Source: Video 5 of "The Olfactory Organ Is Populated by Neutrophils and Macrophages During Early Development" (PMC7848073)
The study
The authors use living transgenic zebrafish larvae to examine immune cells (neutrophils and macrophages) and the blood and lymphatic vessels around the developing olfactory organ. They also film the larvae during exposure to copper (10 µM CuSO4), which earlier work showed damages olfactory sensory neurons.

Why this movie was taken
It is a magnified 35 min extract showing the olfactory organ of one 5-day-old larva during copper exposure. The larva carries four reporters in two colours. Green marks both blood vessel endothelium (fli1a:EGFP) and neutrophils (mpx:GFP); red marks both erythrocytes (gata1:DsRed) and olfactory sensory neurons (OMP:RFP), so colour alone does not separate the cell types. The nasal vein is in this region but is not labelled in the frames. Single panel, maximum projection of 300 µm depth, one frame per minute; the printed clock runs from 118 to 152 min. It is unsure whether the clock counts from the start of imaging or of copper treatment. Scale bar 50 µm.

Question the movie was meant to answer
How do neutrophils behave relative to the blood vessels near the olfactory organ during copper exposure?

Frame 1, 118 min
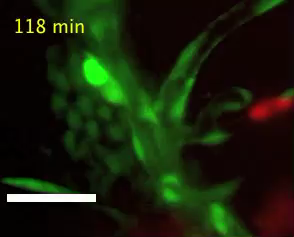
This is the vasculature beside a zebrafish larva's olfactory organ, a sensory epithelium whose neurons sit exposed to the surrounding water and so to dissolved copper. Endothelial cells carrying fli1a:EGFP line the vessels. A broad trunk, possibly the nasal vein, is joined by narrower branches, one with two labelled walls around a dark lumen, and the brighter spindle-shaped swellings along the walls are probably endothelial cell bodies. In other zebrafish tissues, damaged cells release signals that draw neutrophils through tissue by amoeboid crawling, and neutrophils can also travel in blood, adhere to endothelium and cross it. The experiment asks which of these routes they use here.

At 118 min, one compact, intensely fluorescent cell about 16 µm long lies along the trunk. Its brightness and rounded outline make it probably an mpx:GFP neutrophil, with no long protrusion to suggest fast crawling. The dimmer elongated body touching it could be endothelium, a second neutrophil or part of the same cell. Because depth is projected, the cell could be inside, on or beside the vessel. The fainter rounded cells alongside are perhaps fli1a-expressing neural crest derivatives such as cartilage. A sharp DsRed/RFP streak about 27 µm long beyond the small looped branch could be erythrocytes in file, but neurons cannot be excluded. A diffuse DsRed/RFP haze beyond the trunk's far end has no cell outlines and may be out-of-focus olfactory neurons.

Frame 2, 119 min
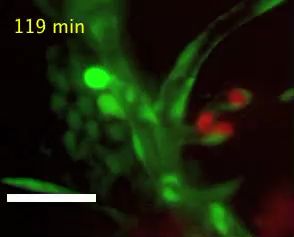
The red cells in the side branches now look like erythrocytes rather than neurons. Within a minute the pair seen earlier is gone from its place, and three separate rounded cells, each roughly 8-10 µm across, lie along the thin-walled loop and the branch beside it. Olfactory neurons are anchored in their epithelium and would not redistribute this way, so these small vessels probably carry blood. At one frame per minute, I can't tell whether these are the same cells or which way they flow.

Beside the trunk, the bright probable neutrophil has changed from an oblong to a rounder body, shifted a few micrometres and tapered toward the vessel. This suggests active shape change with little net travel, as if it were held locally rather than swept along. The dimmer body is now separated from it by a dark gap and is more rounded, making a second neutrophil more likely, although an endothelial cell uncovered by the first is possible. The small new spot nearby is equally ambiguous.

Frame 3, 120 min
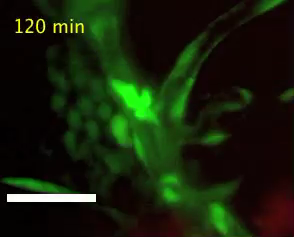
The probable neutrophil has switched from rounded to actively migrating: it now lies stretched over the trunk where the thin-walled branch joins, its centre about 25 µm from its last position, with a tapered rear and a lobed, forked leading part. My suggestion that it was held locally no longer fits. Forking suggests competing actin-driven protrusions, although an endothelial cell body beneath probably adds to its apparent length. Free blood flow would usually carry a cell much farther in a minute, so it is probably crawling, but projection cannot show whether it is inside the lumen or on the outer wall.

The dimmer cell has also moved, about 15 µm along the trunk's edge, while the vessel walls stayed put. That makes it probably a second neutrophil, not endothelium.

The erythrocytes have left the small loop, exposing its endothelial walls, which supports intermittent blood-cell passage there.

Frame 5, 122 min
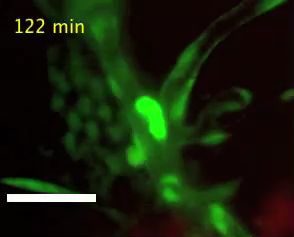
Both probable neutrophils are crawling the same way along the trunk, at speeds typical of amoeboid migration. The brighter cell first slowed its advance, spreading into several lobes while moving only about 6 µm. It then resolved into a smooth, bent body about 27 µm long, aligned with the vessel, and advanced about 7 µm. This fits competing protrusions giving way to one dominant front, probably as actin assembly concentrates there and myosin draws in the rear. Its departure uncovers an endothelial cell body on the wall, so endothelium probably inflated its earlier outline.

The dimmer cell stays rounder and moves steadily, about 7-10 µm per minute, to reach another endothelial cell body. It bulges beyond the vessel outline, so it is probably following the outer wall. The brighter cell stays within the trunk's silhouette, so it could be inside the lumen or on the surface. Shared direction suggests a common cue or the vessel acting as a track, but doesn't show that copper damage guides them.

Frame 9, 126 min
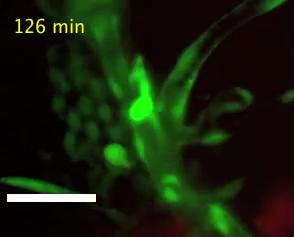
The bright neutrophil has stopped and turned its polarity around, while the dimmer one has left the vessel, so the two no longer travel together. This weakens my idea of a shared cue or track along the vessel. The dimmer cell exposes the endothelial cell body that stayed behind, and now lies in the tissue among the fainter rounded cells. It roams there at about 5-10 µm per minute but doubles back, ending only about 11 µm from its start, which looks more like local searching than directed chemotaxis.

The brighter neutrophil creeps 2-3 µm further down the trunk by 123 min, then gathers its mass back into a broad body at the junction and raises a small pointed bump by 124-125 min. Within the next minute, that bump becomes a thin, forked extension about 25 µm long, directed back up the trunk, against its earlier travel. This front reaches the trunk's edge and the gap beside the branch, while the rounded bulk remains over the vessel. A narrow front leading a bulky body would fit escape through the endothelium, but a cell already on the outer wall could stretch away similarly, and no pore is visible.

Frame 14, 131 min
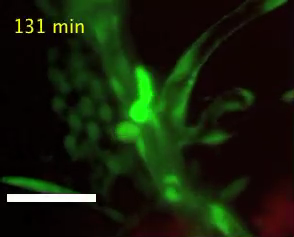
The bright neutrophil is probing hard but going nowhere. At 127 min most of its mass shifts into the front, leaving a small rear, and the tip bends into the gap between trunk and branch. Over the next two minutes the tip withdraws and the rear swells again into a round bulb at nearly its original spot. At 130 min a thin side protrusion reaches toward the branch, then is gone a minute later. Its rear is probably anchored, by adhesion or a tight passage, while actomyosin contraction pushes cytoplasm back and forth. Stalled escape through the endothelium would fit, but the connecting region is now about 7-8 µm wide, so no narrow pore is evident, and an adherent cell on the outer wall remains possible.

The dimmer neutrophil sends out a tapered front, rounds up and returns about 15 µm to the trunk, now abutting the bright cell in projection. This steadier course weakens my local-searching reading. Neutrophils can attract one another, for instance through leukotriene B4, but the vessel could equally be its target.

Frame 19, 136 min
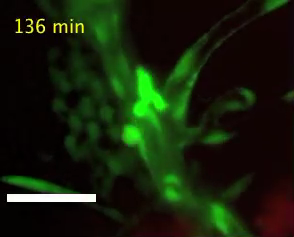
The bright neutrophil is still held at the trunk, now dividing its cytoplasm between two fronts. A thin side spike appears near its waist at 132 min, shortens and is gone by 134 min, when the older front instead forks at its tip. By 135 min that fork has merged and a thick arm, about 10 µm long, extends over the junction with the branch. It persists to 136 min while the rear bulb shrinks from about 12 to 10 µm, so contraction is probably driving contents out of the rear into competing fronts. The older front keeps its length, so neither has won. The waist narrowed to roughly 5 µm at 134 min and stayed in place, which fits a tight passage through endothelium, although adhesion to the outer wall could also hold the cell.

The dimmer neutrophil stays at the trunk's edge, extending a pointed protrusion into the tissue at 134 min, then retracting it and rounding up. A gap now separates the pair, so attraction between them looks less likely.

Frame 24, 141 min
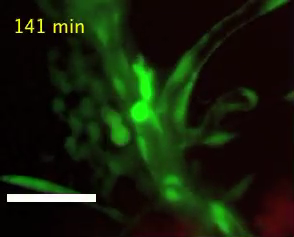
The bright neutrophil abandons its side arm and keeps only the older front, still without leaving the junction. The arm persists to 137 min, then vanishes within a minute while the bulb over the trunk swells back to about 12 µm, probably as actomyosin contraction returns cytoplasm to it. The older front then breaks into small lobes, which suggests active probing, but the bulb barely moves. By 139-141 min a neck only about 4 µm wide joins the two. This persistent dumbbell favours a cell squeezed through a tight opening, possibly in the endothelium, with its stiffer nucleus perhaps lagging. Tight adhesion to the outer wall isn't excluded.

The dimmer neutrophil sends thin projections into the tissue at 138 min, then pulls its body off the trunk, opening a gap of about 8 µm by 140 min. A minute later it has a two-lobed body and has closed about half of that gap, so it is again exploring close to the wall. Its easy departure suggests it was outside the vessel.

A faint DsRed signal at the root of the side branch at 138 min only is probably a passing erythrocyte.

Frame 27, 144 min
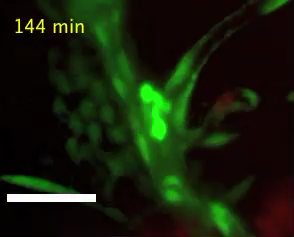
The bright neutrophil has broken its long hold and turned back down the trunk. At 142 min it retracts its old front by about 5 µm and pushes a blunt arm from the waist toward the side branch. By 143 min the body gathers between arm and rear bulb, enclosing a small dark gap, either an obstacle it wraps around or just overlapping lobes. A minute later the bulb has left its site, and a new lobe reaches about 12 µm down the trunk, probably as one side protrusion captured actin assembly and contraction drained the rest. The neck has shifted too, which weakens my fixed-pore reading; adhesion that finally released explains this equally well.

The dimmer neutrophil stretches into a rod about 16 µm long aimed at the trunk, rounds up against its edge at 143 min, then is no longer distinguishable as a separate cell. It may have flattened along the wall or crawled over, under or into the vessel; entry isn't shown.

Faint erythrocyte signal returns to the loop, so it is still perfused.

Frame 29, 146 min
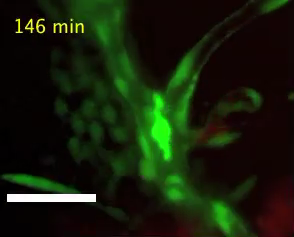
The bright neutrophil now crawls down the trunk with one dominant front, and its long hold at the junction is over. By 145 min the old upper lobe has drained into a thin, curved tail, while the main body swells to about 11 µm wide. By 146 min a narrow front has advanced about 11 µm along the vessel's axis since 144 min and the tail has straightened behind it. Actomyosin contraction is probably emptying the rear into the new front. The tail's slow withdrawal suggests that the rear adhesion is still releasing. The cell stays within the trunk's silhouette, but whether it is inside the lumen remains open.

A dimmer body reappears on the same edge of the trunk where the second neutrophil was lost, about 40 µm farther down. At 145 min it is stretched thin within the trunk's outline, just past an endothelial cell body; a minute later it has rounded up. It is probably the same cell sliding along the wall, but that needs about 20 µm per minute, twice its usual pace, so another neutrophil is possible.

The DsRed signal shifts from the loop toward the trunk, roughly 9 µm per minute. If this is one group of erythrocytes, the loop is emptying very slowly into the trunk.

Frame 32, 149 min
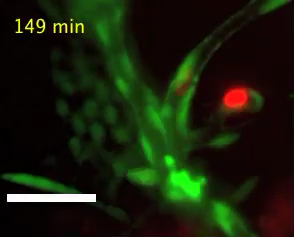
The bright neutrophil continues down the trunk in a stick-slip fashion. Its tail shortens by about 9 µm by 147 min as cytoplasm fills the front, making two lobes joined by a waist. Over the next minute both lobes hold still while a lobed patch brightens about 13 µm ahead, probably a new front joined by a thin bridge, though a separate cell isn't excluded. By 149 min nearly everything has drained into that region, moving the body roughly 25 µm and leaving a small rear knob. Rear adhesions probably released suddenly under actomyosin contraction. The waist forming away from the junction further weakens a fixed-pore reading. Following the trunk's axis fits crawling either inside or on the wall.

The dimmer neutrophil bulges beyond the trunk's edge at 147-148 min, then moves along it and elongates, pointing into the tissue, so it is probably outside the vessel by then.

DsRed signal lingers at the loop's outlet to 147 min. At 148 min it has left there and lies at the mouth of the two-walled branch, beside the bright cell, and at 149 min about 23 µm out along that branch. If this is one group, erythrocytes passed from the loop across the trunk and out along the branch. A new, intense DsRed cluster about 17 µm long also fills the loop at 149 min.

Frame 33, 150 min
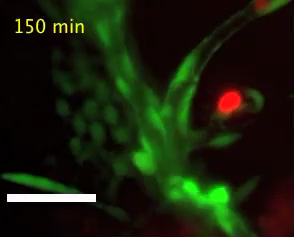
The bright neutrophil keeps crawling down the trunk by the same stretch-and-drain cycle. Its small rear knob is gone, probably pulled in by actomyosin contraction, and its mass is now split between a smaller rear lobe and an 11 µm front lobe joined by a thin bridge. The cell's centre has advanced about 13 µm. A dumbbell forming at yet another site, well past the junction, makes a single fixed pore still less likely. The front lobe sits at the trunk's edge and seems to bulge slightly beyond it beside an endothelial cell body, which leans toward the outer wall, though projection prevents certainty. Fainter rounded structures uncovered behind it are probably endothelium.

The dimmer neutrophil drops its tissue-directed elongation, rounds up and reverses about 8 µm along the trunk's edge to abut an endothelial cell body, still patrolling locally.

DsRed cells in the loop shift only about 4 µm trunkward, consistent with slow drainage. The signal in the two-walled branch has left its lower part and now lies at its far end, some 60 µm on. With the earlier positions at the branch mouth and just above it, this favours flow outward from the trunk, although one frame per minute cannot prove these are the same cells.

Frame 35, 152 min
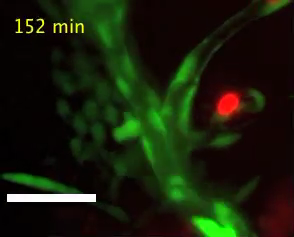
The bright neutrophil completes another stretch-and-drain cycle and heads out of view down the trunk. First its rear collapses into the stationary front lobe, leaving a ragged edge with a thin trailing strand, probably retraction fibres peeling off their adhesions under actomyosin contraction. Its body then moves roughly 18 µm in a minute, across the trunk to the opposite edge, and elongates along the vessel. It could have crossed over the outer surface or through the lumen. The bodies it uncovers stay in place and are probably endothelium.

The dimmer neutrophil goes the other way. It flattens past the wall's endothelial cell body, then advances about 17 µm and swings into the tissue, its inner end still touching the trunk. This strengthens its outside position and argues against a cue both cells follow.

The loop's erythrocytes creep only 1-2 µm, so they look nearly stalled.

Overall, both neutrophils repeatedly use the vessel as a crawling substrate. Crossing of the endothelium remains unproven, as does any causal role for copper.

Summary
Vessels beside the olfactory organ carry blood and also serve as crawling surfaces for immune cells. Two probable neutrophils, brighter and changing faster than the stationary fli1a:EGFP endothelium, moved by amoeboid crawling, in which actin probably pushes fronts out while myosin empties the rear. From 118 to 122 min both travelled down the trunk, possibly the nasal vein. They then separated. The brighter cell turned its front back up the trunk at 124-126 min and was held near the branch junction until 143 min, extending and withdrawing fronts and often taking a dumbbell shape. It released at 144 min and crawled down the trunk in stretch-and-drain cycles, reaching its lower part by 152 min, near a diffuse, stationary DsRed/RFP haze that may be out-of-focus olfactory neurons. The dimmer cell patrolled the trunk's edge and neighbouring tissue, leaving the wall by 126 min, returning by 131 min, leaving again at 140 min, and swinging into tissue at 149 and 152 min; its identity across 144 min, when it was hidden, is probable only. Erythrocytes passed intermittently through the side branches and nearly stalled in the loop at the end. The vessel walls kept their layout throughout.

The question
The movie answers this partly. During copper exposure, neutrophils associate closely but dynamically with the vessels: they crawl along them, pause, change shape, leave and return. Crawling along the trunk is clear at 118-122 and 144-152 min, and prolonged holding at the junction at 126-141 min. The dimmer cell is mostly outside the vessel, since it bulges or projects beyond the wall at 122, 126, 140 and 152 min. The brighter cell could be in the lumen or on the outer wall. Its dumbbell shapes allow for crossing the endothelium, but depth projection hides any passage. This extract has no untreated larva or pre-copper period, so copper's role is untested here. A companion recording of a larva with the same reporters, with copper added at 37 min, offers one comparison: neutrophils already crawled between the olfactory organs before copper, but bright neutrophils were rare around the rostral vessels then and were repeatedly seen there within about half an hour afterwards. That is one animal, and time in the mount changed too. Related work from adult fish states that neutrophils use the blood vasculature to reach the developing olfactory organ after injury (PMC9186071); this extract shows use of the vessel but not the destination.

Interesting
First, the bright neutrophil stayed at the junction for about 20 min while its fronts competed. The branch point could offer adhesion molecules, chemokine or a crossing site; on cultured endothelium, neutrophils crawl to preferred exit hotspots set partly by ICAM1 and ICAM2 (PMC10503216). The hold is clear, its cause uncertain. Later dumbbells formed well away from the junction, so the shape alone does not mark a pore. Optical sections with a junction marker and a plasma dye would locate the cell, and blocking integrins would test adhesion.

Second, the two neutrophils behaved differently within tens of micrometres: one mostly followed the trunk, the other shuttled between wall and tissue. They may occupy different compartments or activation states, or the dimmer may be another mpx-expressing myeloid cell. Confidence is moderate for the difference and low for its cause. Tracking many cells in 3D with a macrophage reporter, with and without copper, would test this.

Third, the loop filled and emptied, and its erythrocytes nearly stalled by 152 min, suggesting intermittent perfusion. From 144 to 150 min DsRed signal appeared in turn in the loop, at its outlet, at the mouth of the two-walled branch and at that branch's far end, as if blood crossed the trunk and left along the branch. Confidence is moderate for intermittency and low for direction, because one frame per minute misses fast flow. High-speed imaging before and after copper would show the true direction and whether flow changes with treatment.

